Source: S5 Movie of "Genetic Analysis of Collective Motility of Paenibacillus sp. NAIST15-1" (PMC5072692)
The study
The authors isolated this rod-shaped, spore-forming bacterium from weed roots and associated soil. They grow it on media solidified with different amounts of agar, delete selected genes, and compare how colonies spread and how individual cells behave under the microscope.

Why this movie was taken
It shows the wild-type strain, as the reference for a mutant lacking the gene cmoA filmed in the same way in a separate movie. Cells were spotted onto the centre of a 0.6% agar plate and incubated at 37°C for 6 h. A coverslip was then placed directly on the leading edge zone of the colony, and the cells were filmed by video light microscopy. There is a single panel and no fluorescent marker; the brownish tone is not a label. The movie plays in real time; the printed clock runs from 14:57'07 to 14:57'17, about 10 s. Scale bar 20 µm.

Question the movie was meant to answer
How are wild-type cells arranged at the leading edge zone on 0.6% agar, and what movement, if any, do single or neighbouring cells show?

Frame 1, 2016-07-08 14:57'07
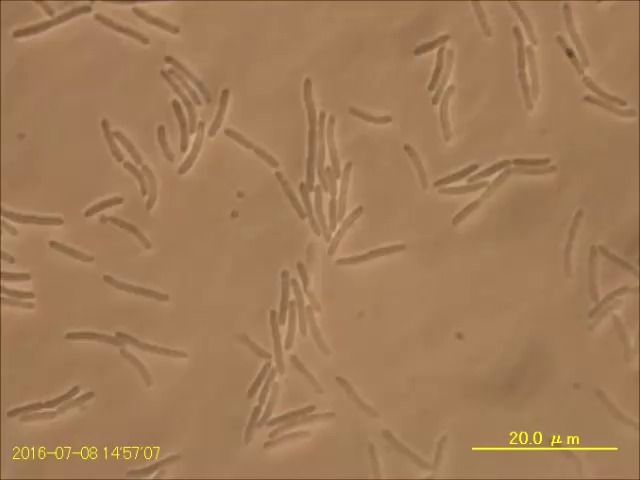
Paenibacillus sp. NAIST15-1 is a rod-shaped soil bacterium, and this movie asks how its wild-type cells behave where the colony advances over soft agar. In related Paenibacillus, peritrichous flagella drive spreading through a thin liquid film that the colony draws from the agar or helps to maintain, and neighbouring cells often travel together as rafts. Soft 0.6% agar should supply fluid fairly freely, so cells could swim singly or move as groups. Flagella and secreted material are too fine or too transparent to see here; the cell bodies stand out by their refractility. Comparison with the cmoA mutant, filmed separately, will test whether that gene affects arrangement or movement.

After 6 h, the cells at the leading edge form a sparse population with much open surface between them. Most are rods roughly 5–10 µm long and 1 µm wide, and some are joined end to end with a visible constriction, probably dividing or newly divided. Many lie side by side in staggered bundles of about three to ten, while others are alone. This alignment could come from cohesion, shared movement, or daughters staying together after division, and the coverslip may have disturbed it. One frame cannot show whether any cell is moving.

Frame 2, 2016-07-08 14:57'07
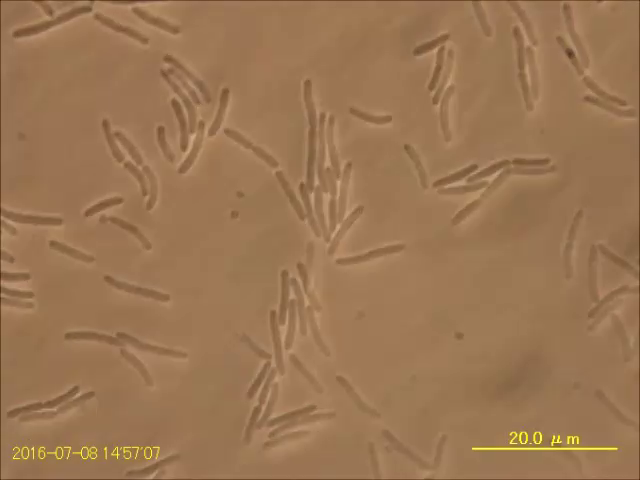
The cells show no measurable change here, because the two pictures are consecutive video frames about 0.03 s apart. Lone rods, end-to-end pairs and side-by-side bundles all keep the same positions and angles.

So short an interval cannot tell a moving cell from a still one. Paenibacillus vortex swims in liquid at up to about 10 µm per second [PMC2268691]; a rod at that speed would shift only about 0.3 µm, a few per cent of its length, and a slower glide along the agar would shift it less. The stillness therefore says nothing yet about whether flagella are turning, whether the fluid film pins the rods, or whether neighbours hold each other in place. It only fixes the starting arrangement from which any later movement can be judged.

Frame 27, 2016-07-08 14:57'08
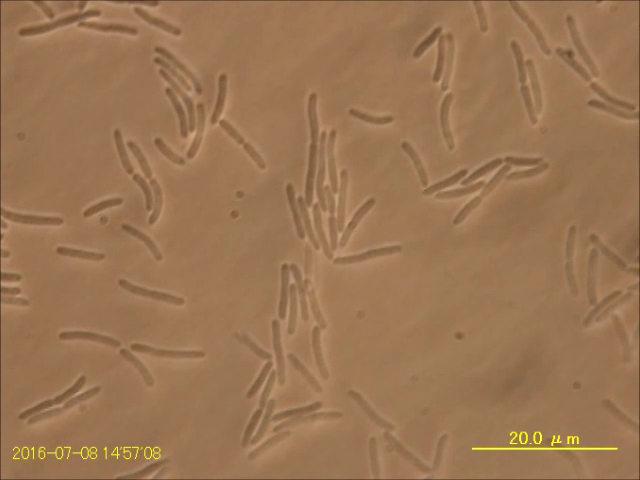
The wild-type cells are moving, mostly gliding along their long axes by about 1–2 µm as the clock advances from 07 to 08. Lone rods slide lengthwise, and an end-to-end pair backs away from the large bundle whose outer cell it had nearly touched; that cell swings more in line with its bundle. Bundles shift too, with their cells roughly aligned but sliding past one another at different rates. A few lone rods stay put.

Directions differ between neighbours while those few rods hold their positions, so stage drift or a uniform current under the coverslip is an unlikely cause. Rotating flagella probably drive this, at a pace well below typical free swimming, perhaps because the thin film, agar and glass add drag. Lone cells move without contact, so grouping is not required. In Bacillus subtilis swarms, by contrast, isolated cells often stall where liquid runs short [PMC11623706], so most cells here probably have enough fluid, and the stationary few may not.

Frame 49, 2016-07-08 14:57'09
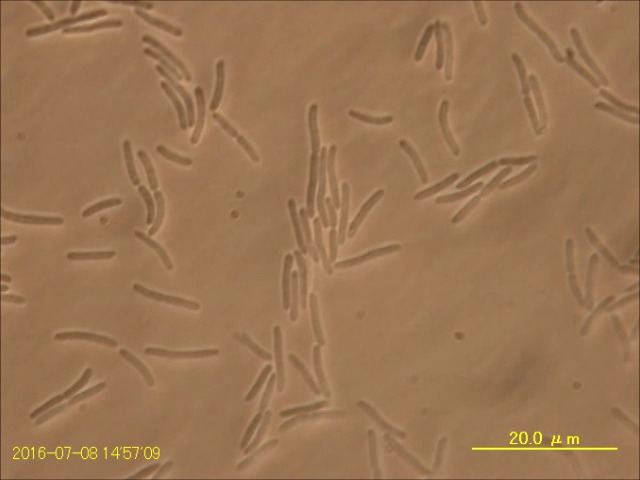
The wild-type cells keep moving along their long axes, and contacts between neighbours form and break within a second. Several lone rods each advance about 2 µm, one of them pulling clear of two cells it had been touching, while a few others stay still. Groups also travel: four cells in two side-by-side columns shift together, and the staggered bundle nearest them moves the opposite way, leaving behind a curved rod that had lain against its end.

The large bundle shows how loose the grouping is. Most of its cells slide one way as a trio from the neighbouring cluster slides up against them, and a rod at its edge departs. Each cell probably drives itself with its flagella, with close packing and shared fluid aligning neighbours and coupling their motion. Such quick partner exchange argues against rigid adhesion or simple retention of daughters after division as the sole basis of the bundles, though weak cohesion remains possible.

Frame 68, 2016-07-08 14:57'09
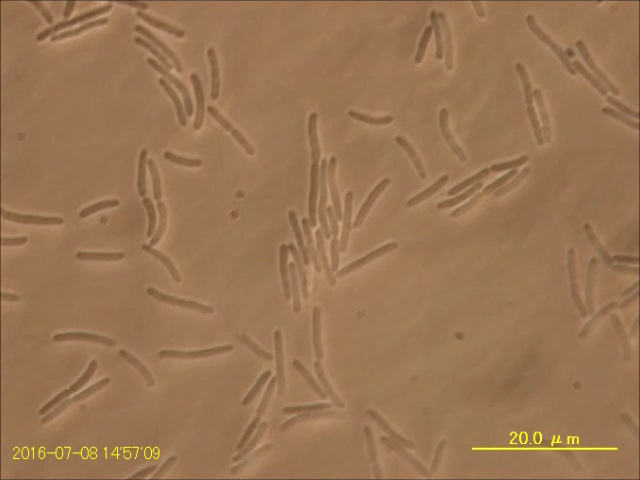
The wild-type cells keep gliding lengthwise, and the interval separates movement as a group from movement past one another. The two columns of four cells travel about 1.5 µm together while their leading-to-trailing order is kept, and the outer trailing rod swings inward until the columns lie closer together. The curved rod ahead advances too, staying close to their front.

In the large bundle, traffic is opposed: its far cells slide down toward the neighbouring trio while that trio pushes up alongside, increasing their overlap. The edge rod keeps departing, and the end-to-end chain beyond the trio withdraws the other way, bending at its junction. Several lone rods move 1–2 µm in under a second, but others barely move.

Side-by-side contact therefore aligns cells without fixing their direction. Flagellar thrust is the probable motor, with steric contact, shared fluid or capillary attraction drawing flanks together; the movie cannot separate these.

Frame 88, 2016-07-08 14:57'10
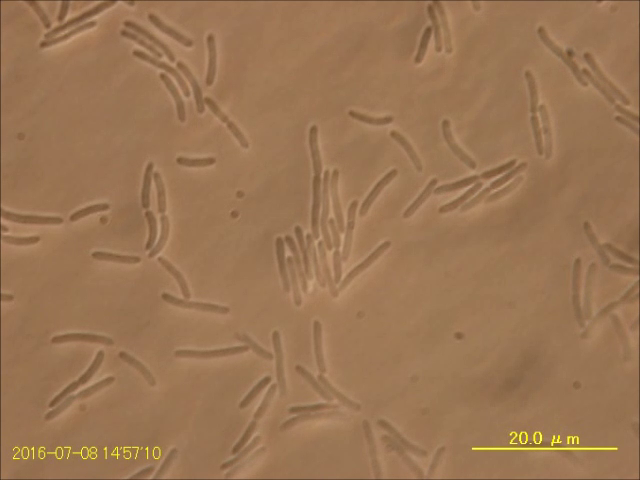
The wild-type cells keep cruising at a fairly steady pace, and the interval shows they are self-driven even while touching. The four-cell double column travels about 2 µm with its order intact, but the curved rod ahead outruns it, opens a gap and reaches the flank of a lone rod. That rod and three others nearby advance about 2 µm roughly in parallel, while another goes the opposite way and two barely move, which again argues against a shared current.

The large bundle's opposed streams slide further past each other, so trio and descending cells now interdigitate side by side. A slanting rod at its edge swings about 15° toward the bundle's axis, and another curved rod runs up against the right-hand group. The withdrawing pair bends more sharply where its two cells meet, as either a flexible hinge or a loose contact between separate cells would.

Collisions therefore both align cells and recruit new neighbours. Flagellar thrust plus crowding could suffice; weak cohesion is not excluded.

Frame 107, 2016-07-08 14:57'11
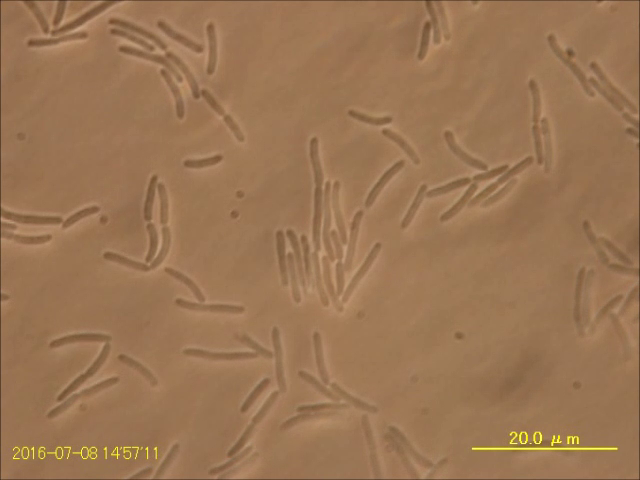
The wild-type cells keep gliding at a similar pace, and this interval shows collisions turning cells into alignment. The curved rod pressing on a lone rod's flank swings about 10° toward that neighbour's axis as both advance roughly 2 µm, still in contact. The double column moves about 1.7 µm with its order intact, until a rod crossing from its side reaches its front and tilts in the column's heading.

In the large bundle, the opposed streams slide further past each other, and the slanting edge rod swings another 15° or so toward the bundle's axis. Opposed sliding also appears in the right-hand group, where one cell pushes forward to the neighbouring end-to-end pair while adjacent cells slip back.

Flagellar thrust probably drives cells forward while contact at a flank supplies the turning force; capillary attraction or weak cohesion could help hold contacts. Touching cells moving in opposite directions suggest that any adhesion is weak enough for propulsion to shear.

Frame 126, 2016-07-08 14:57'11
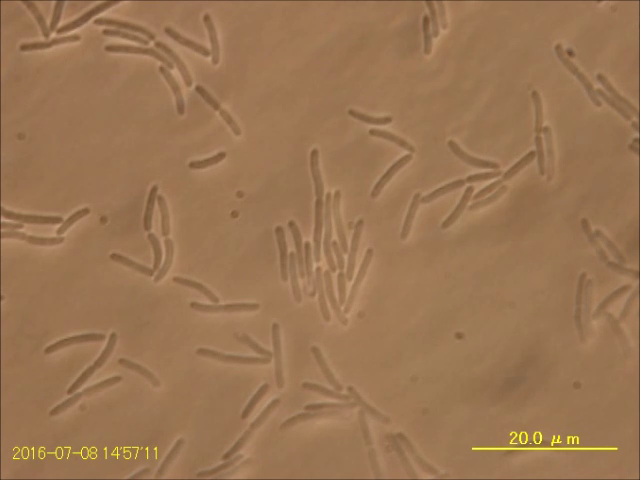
The wild-type cells keep gliding at a similar pace, and many of the new contacts turn rods rather than stopping them. The curved rod on its neighbour's flank swings about another 10° toward that neighbour's axis as both advance about 2 µm. Below the large bundle, the withdrawing end-to-end pair comes apart: its leading cell slides on, while the trailing cell pivots by roughly 20° toward two rods it runs into, and the nearer of these turns about 20° in the same sense. Their junction was therefore no firm link. A rod joining the right-hand group swings about 10–15° toward that group's axis. The double column advances about 1.5 µm in order, with the crossing rod still at its front and moving along with it.

Contact does not always couple motion. One rod slides about 2 µm past a short neighbour that barely moves, then runs its tip into the flank of an upright rod without yet turning it. In the large bundle, opposed sliding continues while the slanting edge rod closes in further.

Steric torque on flagella-driven rods probably explains the turning. Capillary attraction may help, but any adhesion must be weak enough to let neighbours slide.

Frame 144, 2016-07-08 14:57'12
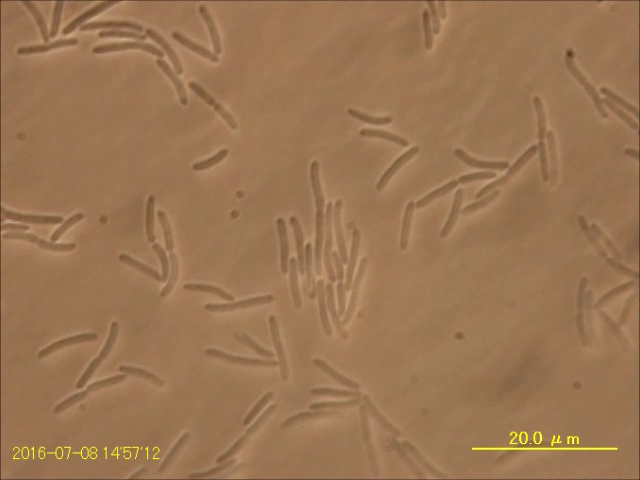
The wild-type cells keep gliding at about 1–2 µm per interval, and collisions now also turn the cells being struck. The rod that had run its tip into an upright neighbour's flank without turning it now tilts it by about 5–10°, with the end nearer the contact carried along the pusher's heading. The curved rod presses just behind its partner's middle, and that partner's front swings the opposite way by about 10°; the curved rod turns with it, so they travel together without closing their angle further.

Below the large bundle, the trailing cell of the parted pair swings about another 25° and lies more nearly parallel to the rods it ran into. The double column still advances about 2 µm in order. Within the large bundle, most central and right-hand cells descend while the leftmost moves up. Elsewhere, two touching rods part in opposite directions.

Turning that follows the point of contact supports steric torque between self-propelled, probably flagellated, rods. Adhesion seems weak at most, though capillary forces may still help.

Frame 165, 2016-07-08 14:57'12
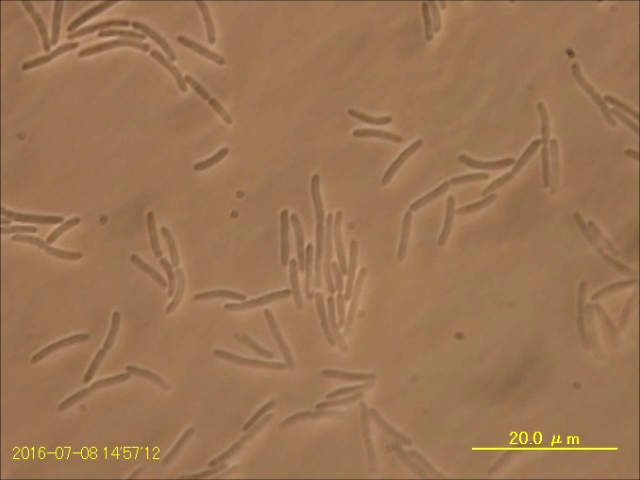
The wild-type cells keep gliding at about 1–2.5 µm per interval, and travelling companions are already shearing apart along their contact. The rod carrying the curved cell advances about 2.5 µm and reaches the large bundle's flank, while the curved cell covers under 2 µm, slips back toward its partner's rear and turns about 10° toward that partner's axis. Touching cells can therefore align without matching speed.

The upright rod, still pushed near its end, tilts about another 10°. Below the large bundle, the incoming rod swings roughly 25° again, and the nearest rod it meets also turns some 15–20° in the same sense, so rotation is shared through contact. The double column advances about 2 µm in order, with the crossing rod swinging about 10° closer to its heading.

Steric torque plus independent flagellar thrust still explains this best, though hydrodynamic or capillary coupling may contribute. A short lone rod remains still beside these movers, perhaps stuck or not rotating its flagella.

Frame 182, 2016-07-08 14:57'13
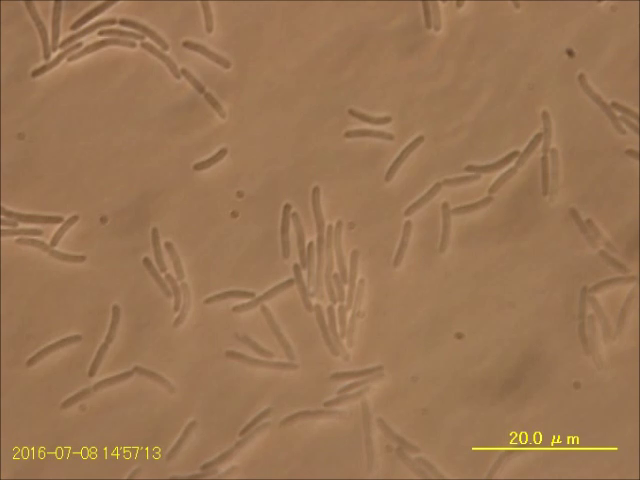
The wild-type cells keep gliding, and a crowded flank now slows an arriving rod as well as turning it. The rod that reached the large bundle drops from about 2.5 µm per interval to under 1 µm and swings about 10° toward the bundle's axis, while the edge cell it strikes is pushed inward at its lower end. The curved cell behind keeps advancing at over 1 µm, so each cell still appears self-propelled.

Below the bundle, the incoming rod swings about 15° more, completing a nearly parallel stack of three that travels together. A curved rod in the right-hand group turns about 20° toward that group's axis. The double column advances about 2 µm in order, with the crossing rod another 15° closer to its heading.

Beside the right-hand group, two cells meeting at a bent end-to-end junction pull slightly apart, so that contact was not a firm link. Flagellar thrust plus steric torque still fits best, with only weak attraction needed.

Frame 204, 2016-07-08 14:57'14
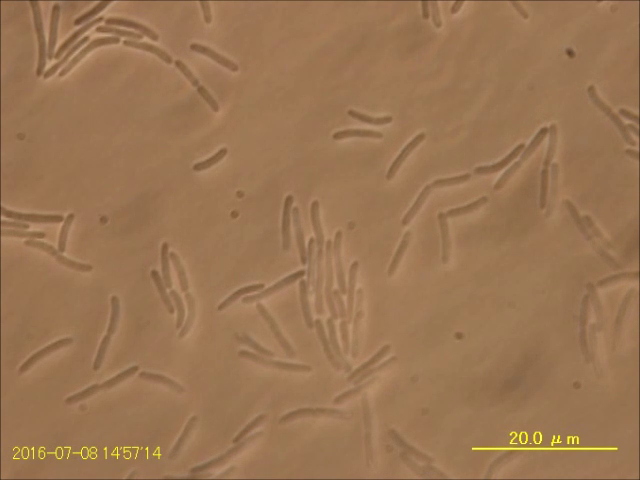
The wild-type cells keep gliding, and a blocked rod recovers once its obstacle slides away. The edge cell it had struck slips about 2 µm down the large bundle, straightening by roughly 10° toward the bundle's axis. The rod then advances about 2 µm without turning, its tip reaching the edge cell's trailing end. The curved rod behind swings another 15–20° and now lies parallel to it.

The double column gains a member: the crossing rod turns another 10° or so and now rides along its flank within about 15° of its axis, so a collision has become recruitment. Below the large bundle, the bundle's descending tip bears on the rear of the nearest stacked rod, whose front swings up about 30° while its two neighbours rotate less, in the same sense. That sense fits steric torque, transmitted flank to flank.

Propulsion still varies between neighbours: one rod slides about 1.5 µm past a motionless partner, and another about 1.7 µm beneath two nearly still ones. Those stationary cells probably are stuck or have idle flagella.

The cells that parted at a bent junction beside the right-hand group stay apart, while a second pair there brings its ends together at a new bend.

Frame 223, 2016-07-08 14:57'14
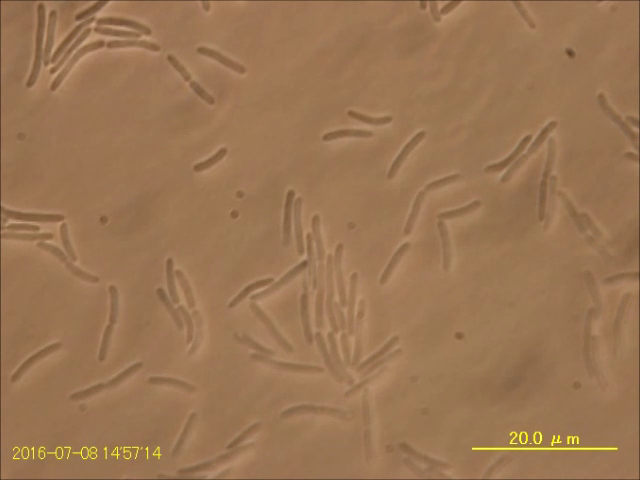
The wild-type cells keep gliding, and one near-perpendicular contact now becomes an alignment. At the left margin of the field, a rod pressed its lower end on a two-cell chain while its upper flank lay against the tip of a motionless long rod. As the chain slides about 1.5 µm past, the lower end moves along with it and the rod swings through nearly 40° about that tip, roughly halving its angle to the chain. Flagellar thrust plus a tangential drag or capillary pull at the chain could produce this turn, with the still cell acting as a fulcrum.

The edge cell slips another 2 µm down the large bundle, but the rod behind it is now blocked by the next cell. It slides up that flank by about 1.5 µm, swinging some 10° toward the bundle's axis, with the curved rod still alongside. The three stacked rods advance about 1.7 µm without much further rotation, while the bundle's tip follows and works in behind the first two, so their turning fades as the push shifts.

The enlarged double column advances about 2 µm in order, while the short lone rod stays still.

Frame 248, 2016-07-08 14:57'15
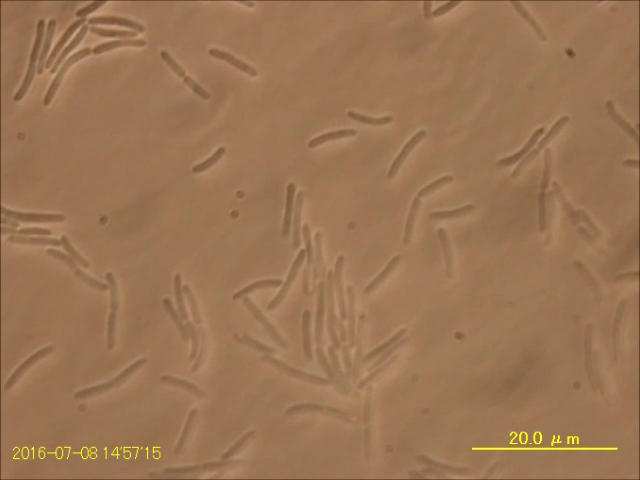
The wild-type cells keep gliding, but contact with the large bundle now splits a pair that had just become parallel. The rod on its left flank swings about 25° toward the bundle's axis, while the edge cell slips 2 µm down. Its curved companion turns about 15° the other way, so the two now lie about 40° apart, with the curved cell's front against the rod's flank. Alignment can therefore be lost as quickly as it forms, as expected from opposing contact torques rather than firm adhesion.

Alignment advances at the left margin: the rod on the two-cell chain closes its angle from about 40° to 15°. The chain's front meets an upright pair, which turns about 10° while moving past. Near the right-hand group, two cells touching at a bend slide apart, so that contact was not a lasting link.

The double column still travels about 2 µm in order, and a gliding rod leaves its motionless partner. Independent flagellar thrust with transient coupling remains the likeliest explanation.

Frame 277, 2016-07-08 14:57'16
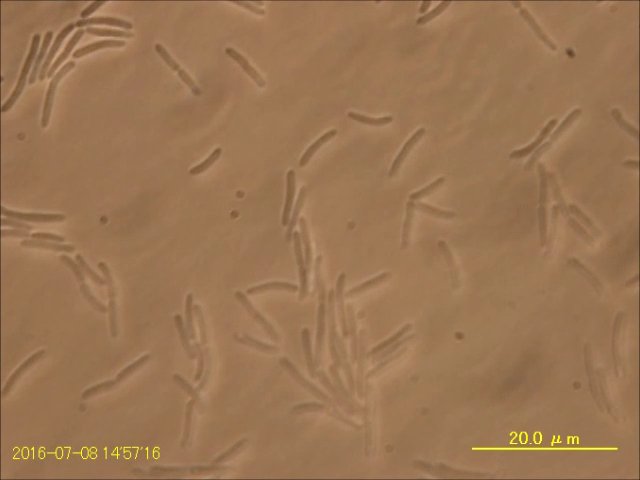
The wild-type cells keep gliding, and some turn with no neighbour touching them. Above the large bundle, a lone curved rod advances about 2 µm while swinging 25–30°; another isolated rod bends its path by about 15–20° in the opposite rotational sense. Earlier notes leaned on contact torque as the source of turning, but it is not the only one. Opposite senses argue against a shared rotating current; bent bodies or uneven flagellar thrust are likelier.

Contact still matters. The rod on the large bundle's left flank swings another 40° or so to lie almost parallel to the bundle, while its curved companion follows, front pressed near the rod's rear, now almost at right angles. That push is in the right place to help the turn. At the left margin, the two-cell chain swings about 15–20° toward the upright pair as it slides past.

A few rods barely move, so propulsion still differs from cell to cell.

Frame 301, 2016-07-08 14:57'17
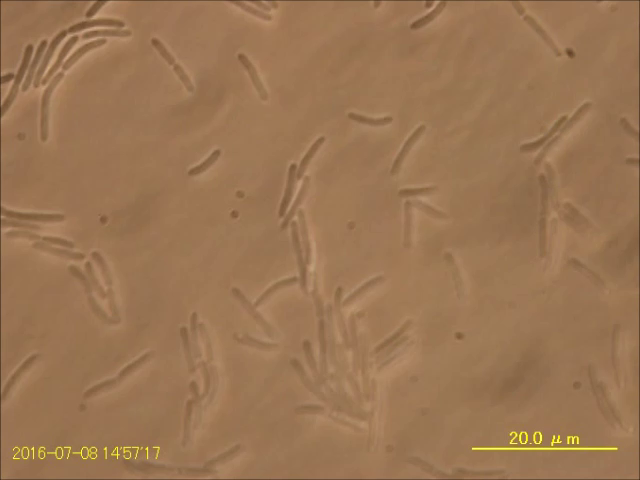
The wild-type cells keep gliding, and a cell that was turning on its own now joins others by collision. The curved rod above the large bundle advances another 1–2 µm, swings a further 10° or so and meets a pair coming the opposite way. That pair tilts up to 10° toward the curved rod's axis, and the front of the newcomer slips between them, so opposed cells align without stopping. Another isolated rod keeps turning the same way as before, by about 15°, which supports a lasting asymmetry in body shape or flagellar thrust.

At the left margin, the upright pair slides about 2 µm up beside the two-cell chain and tilts, making a near-parallel stack. The bundle's curved companion rotates about 25° toward the cell on which its front presses, until its rear meets a lone rod.

Loose bundles thus form by self-propelled movement and contact. A few cells stay still, and an end-to-end pair that had glided about 9 µm has almost stopped, so stillness can be a passing state and need not mark a cell without flagella. The flagella and any weak attraction remain inferred.

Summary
At the colony edge, the rods behave as self-propelled particles that repeatedly join, align and separate. From 14:57'07, sparse lone rods share the surface with staggered bundles. By 14:57'08 cells clearly move lengthwise, commonly at about 1–3 µm/s (median near 1.6), in different and often opposite directions. Some cells hold their positions among the moving ones, so drift or a uniform current is unlikely.

From 14:57'09 to 14:57'12, opposed cells slide through the large bundle, while a four-cell column travels with its order kept and turns a crossing rod into line. Collisions turn both arriving and struck cells, as pressing bodies would, and an end-to-end pair comes apart. From 14:57'13 to 14:57'17, the crossing rod rides as the column's fifth cell, new parallel stacks form, one aligned pair is split, and some isolated rods turn without contact. A few cells never move, and others slow to a stop or speed up.

Rotating flagella are the probable motor, as in related Paenibacillus, with drag from agar, glass and a thin film slowing them. Steric contact probably does much of the aligning; fluid coupling, capillary attraction or weak cohesion could help. In P. vortex, swarming cells form loose rafts through reversible, non-rigid connections, apparently by their flagella [PMC2268691]. None of these is visible here.

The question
The movie answers the descriptive question clearly for this field. Wild-type cells form a sparse mixture of lone rods, end-to-end pairs and loose, staggered side-by-side bundles (14:57'07), and most move. Lone cells move without contact, groups travel together, and neighbours also slide oppositely, join and part (14:57'09 to 14:57'17). A minority stay still.

It answers the mechanism only partly: rapid partner exchange argues against rigid adhesion, but the motor and any cohesion remain inferred. It cannot show what cmoA does on its own; in the mutant movie filmed the same way, cells form a close-packed sheet whose outermost rods barely move while inner ones slide, but that is one field. The coverslip may have altered spacing, fluid depth, oxygen and speed, and ten seconds cannot show how the colony spreads.

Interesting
1. The four-cell column keeps its order for roughly 28 µm, while the large bundle shears internally. Cells pointing the same way may simply match thrust, or may cohere more strongly. I am confident of the contrast, not the cause. Track orientation and partner lifetime, then pull cells apart with optical tweezers.

2. Motility switches within single cells. One lone rod stays still for all ten seconds while another passes it. A short rod followed throughout glides at up to about 2.5 µm/s, nearly stops by 14:57'12, then creeps back the other way by under 1 µm; another rod speeds up from about 0.4 to over 2 µm/s. In Bacillus subtilis swarms, isolated cells stall temporarily where liquid runs short, with their flagella spread [PMC11623706], and P. vortex loses motility under a coverslip without air [PMC2268691]; either could apply. Stain flagella in live cells and follow individuals for minutes with and without air.

3. Some isolated rods turn persistently in one sense, and an end-to-end pair travels about 15 µm without an obvious reversal. Curved bodies or uneven thrust could cause turning; suppressed reversal could aid spreading. I am moderately sure of the turning, less of suppression. Compare curvature with turning, and film chemotaxis mutants without a coverslip.

